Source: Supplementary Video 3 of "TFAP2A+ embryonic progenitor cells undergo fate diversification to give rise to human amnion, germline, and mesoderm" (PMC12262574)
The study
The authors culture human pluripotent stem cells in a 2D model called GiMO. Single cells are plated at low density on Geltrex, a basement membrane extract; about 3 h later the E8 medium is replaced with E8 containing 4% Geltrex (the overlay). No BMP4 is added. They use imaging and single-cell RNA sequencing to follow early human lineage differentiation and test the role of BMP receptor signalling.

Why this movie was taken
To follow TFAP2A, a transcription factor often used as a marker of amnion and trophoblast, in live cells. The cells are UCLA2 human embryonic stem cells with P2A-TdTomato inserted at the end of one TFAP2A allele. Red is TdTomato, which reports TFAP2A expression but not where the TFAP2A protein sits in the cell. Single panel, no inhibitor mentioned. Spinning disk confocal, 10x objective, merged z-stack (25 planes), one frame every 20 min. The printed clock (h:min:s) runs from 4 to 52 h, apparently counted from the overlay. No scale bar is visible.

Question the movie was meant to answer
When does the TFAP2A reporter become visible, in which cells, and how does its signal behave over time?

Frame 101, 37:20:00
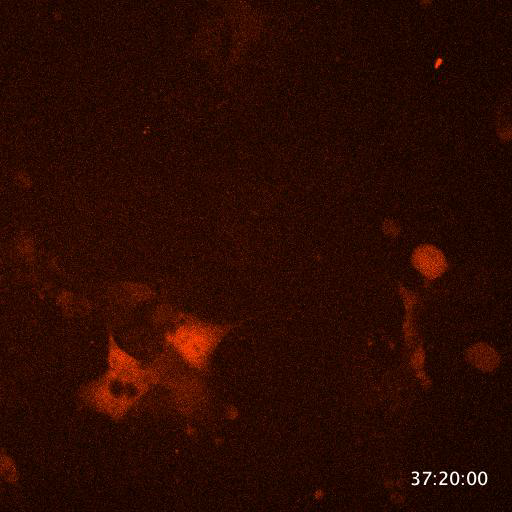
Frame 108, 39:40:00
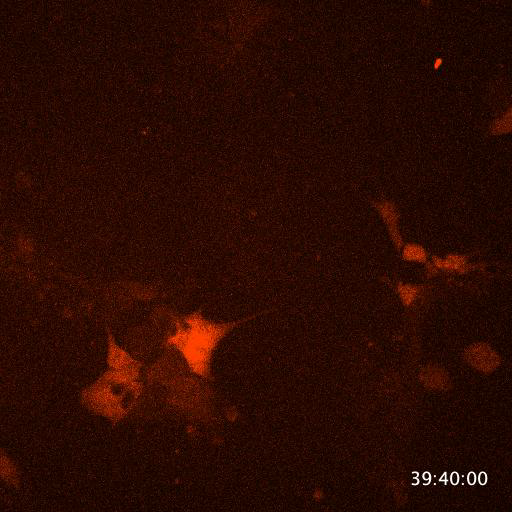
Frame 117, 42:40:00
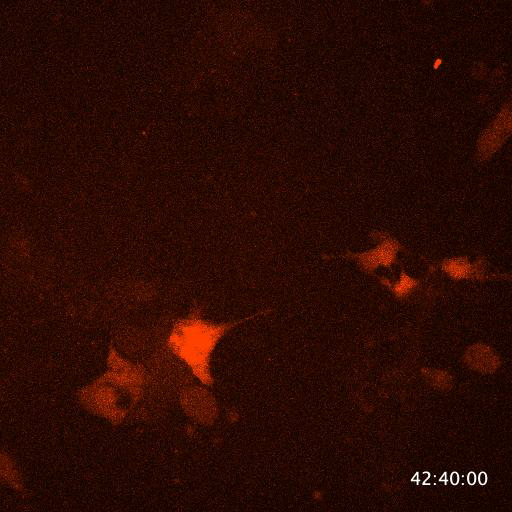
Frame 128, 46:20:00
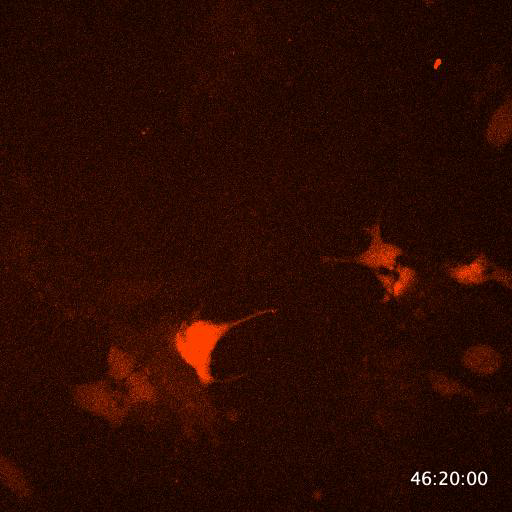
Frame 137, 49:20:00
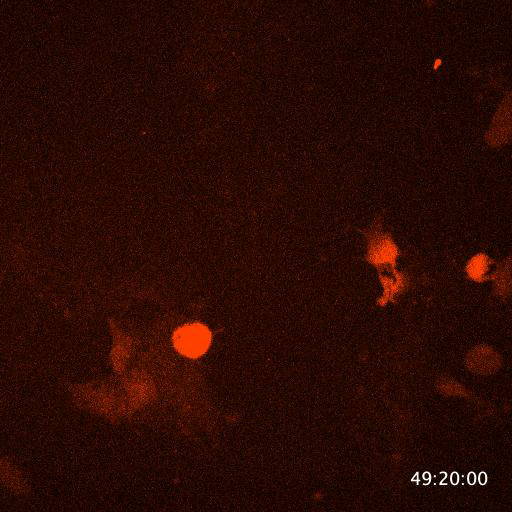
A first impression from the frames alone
Probable sisters diverge: one builds strong TFAP2A reporter, the other stays dim. Seen: the spindle-shaped cell cleaves into two similarly bright round daughters. They stretch along a strand that thins in the middle, leaving a triangular body and a dim oval one. The triangular body climbs to near the display limit by 52 h. The oval body becomes a small spindle and stays dim for about 12 h. Established: a stable soluble reporter is shared roughly equally at division, so inheritance alone cannot create a growing difference. Inference: the sisters differ in synthesis after birth. The triangular cell ends up touching other bright cells while the dim sister sits apart, so contact or position could set TFAP2A output within one cell cycle. The dim cell's lineage link is likely, not certain, because another faint cell could have entered.

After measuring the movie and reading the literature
Sister cells diverge in TFAP2A reporter after division
In one of five cell divisions followed in this movie, two daughters that started equally bright drew apart, one roughly doubling its TFAP2A reporter signal by 52 hours while its probable sister stayed dim.

Tests missing first: this movie has no nuclear label, constitutive marker, phase channel or raw stack, so sister identity, true protein content, cause and fate cannot be settled.

What is seen is one pair. A TFAP2A-TdTomato human embryonic stem cell divides at 35 h. Its daughters are equal at cleavage (30.6k and 30.7k units), overlap for about 100 minutes, then part into an upper triangle and a lower body that flattens into a dim oval. The oval's site was empty until the lower body arrived, which makes it very probably the sister. In fixed apertures the triangle rises from about 27k to 57-68k and the oval stays at 15-21k; the brightness ratio goes from about 1 at 38 h to about 3 by 42:40. The gap opens hours after birth, at first partly because the oval flattens.

Four other pairs in the same movie stayed within about 0.8-1.3 by brightness. The count is thus 1 of 5, and only three pairs were followed beyond 3 h, one of them imperfectly. Two further pairs in other movies give no clear repeat: one stays alike by eye, and one is uninterpretable.

Several measurements urge caution. The exported stack is merged and brightness-adjusted. The mother's own sum rose up to about 1.7-fold by rounding and dividing. In Supplement 8 (media-9) an apparent daughter lost five-sixths to four-fifths of its signal in 2 h. Segmented sums produced false gaps in control pairs. The triangle's sum fell before it rose, fluctuated late, and by aperture ends only level with its rounded mother, so I withdraw the stronger claim that it exceeds her in every measure. It still stands about twofold above a half share.

The best reading, about 70% likely, is that equal sisters later differed in net reporter accumulation. Why is untested. Contact with bright neighbours is not supported, since a cell set apart from the triangle brightens strongly too, but unlabelled neighbours cannot be seen. The dim cell might also be unhealthy.

Such splits are known in kind: 89% of human ESC sisters shared a fate under BMP4 in an OCT4 reporter study, leaving a minority that did not, and mouse Nanog-GFP sisters diverge on differentiation. The source paper describes heterogeneous, dynamic TFAP2A and draws levels diverging by fate; in its text passages, the five figures opened and its antibody table I found no sister analysis. What is left as new is one TFAP2A example.

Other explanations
1) Shape, depth or projection accounts for most of the gap (about 15%). For: rounding effect, flattening of the oval at 38:20-39:40, media-9 warning. Against: the triangle is about twofold above its half share of a fully rounded mother, a state in which projection already reads high; oval is compact.
2) Oval is not the sister (about 10%). For: no nuclear label; daughters overlap at frames 95-99. Against: site empty before, continuous movement.
3) Signal borrowed from the adjoining bright cell (about 5% as sole cause). For: second lobe from about frame 115, late fluctuations. Against: brightness ratio already 2.3 at frame 108 and 2.8 at frame 112, before the lobe.
4) Unequal inheritance: rejected, equal at cleavage.
5) Dim cell sick or arrested: not excluded; it stays smooth and extends a process to 52 h. This would explain low synthesis without a fate choice, and sits within the main explanation.
6) Contact or position as cause: untested.

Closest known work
Nearest: PMC6120590 (opened). Endogenous OCT4-mCherry in human ESCs given BMP4; 89% of sisters chose the same fate, so a minority diverge. Same: human ESCs, endogenous reporter, sisters, BMP-driven differentiation. Differs: OCT4, added BMP4, many tracked pairs, differences largely set within 1 h of birth; here equal at birth and diverging hours later, in one pair.
PMC5833898 (opened): mouse Nanog-GFP sisters are no more alike than non-sisters in differentiation medium. Differs in species, gene and medium.
PMC10203729 (opened, passages): amnion and PGCs arise from TFAP2A-positive progenitors; passages read are not live sister tracking.
Abstracts only: PMC10326346, PMC11272160, PMC13684475.
Left as new: a single example with TFAP2A in the overlay model. No TFAP2A sister report found in 5 searches.

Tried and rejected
- Unequal inheritance: rejected.
- Pre-existing faint cell at the oval's site: rejected.
- Drift, bleaching, repeated frames: rejected.
- Media-9 pair as a second example: not used.
- Media-5 colony: no separable division.
- Claim that the triangle exceeds its mother's whole signal: withdrawn as measure-dependent.
- Segmented sums for control pairs gave false gaps (37:40 pair 2.2x at frame 110; 45:00 pair about 1.8x at birth) because outlines merged or split badly; fixed apertures put these pairs near 1 by brightness. The same weakness applies to segmented sums of the triangle, so apertures are preferred.
- Contact as cause: not supported, not refuted.

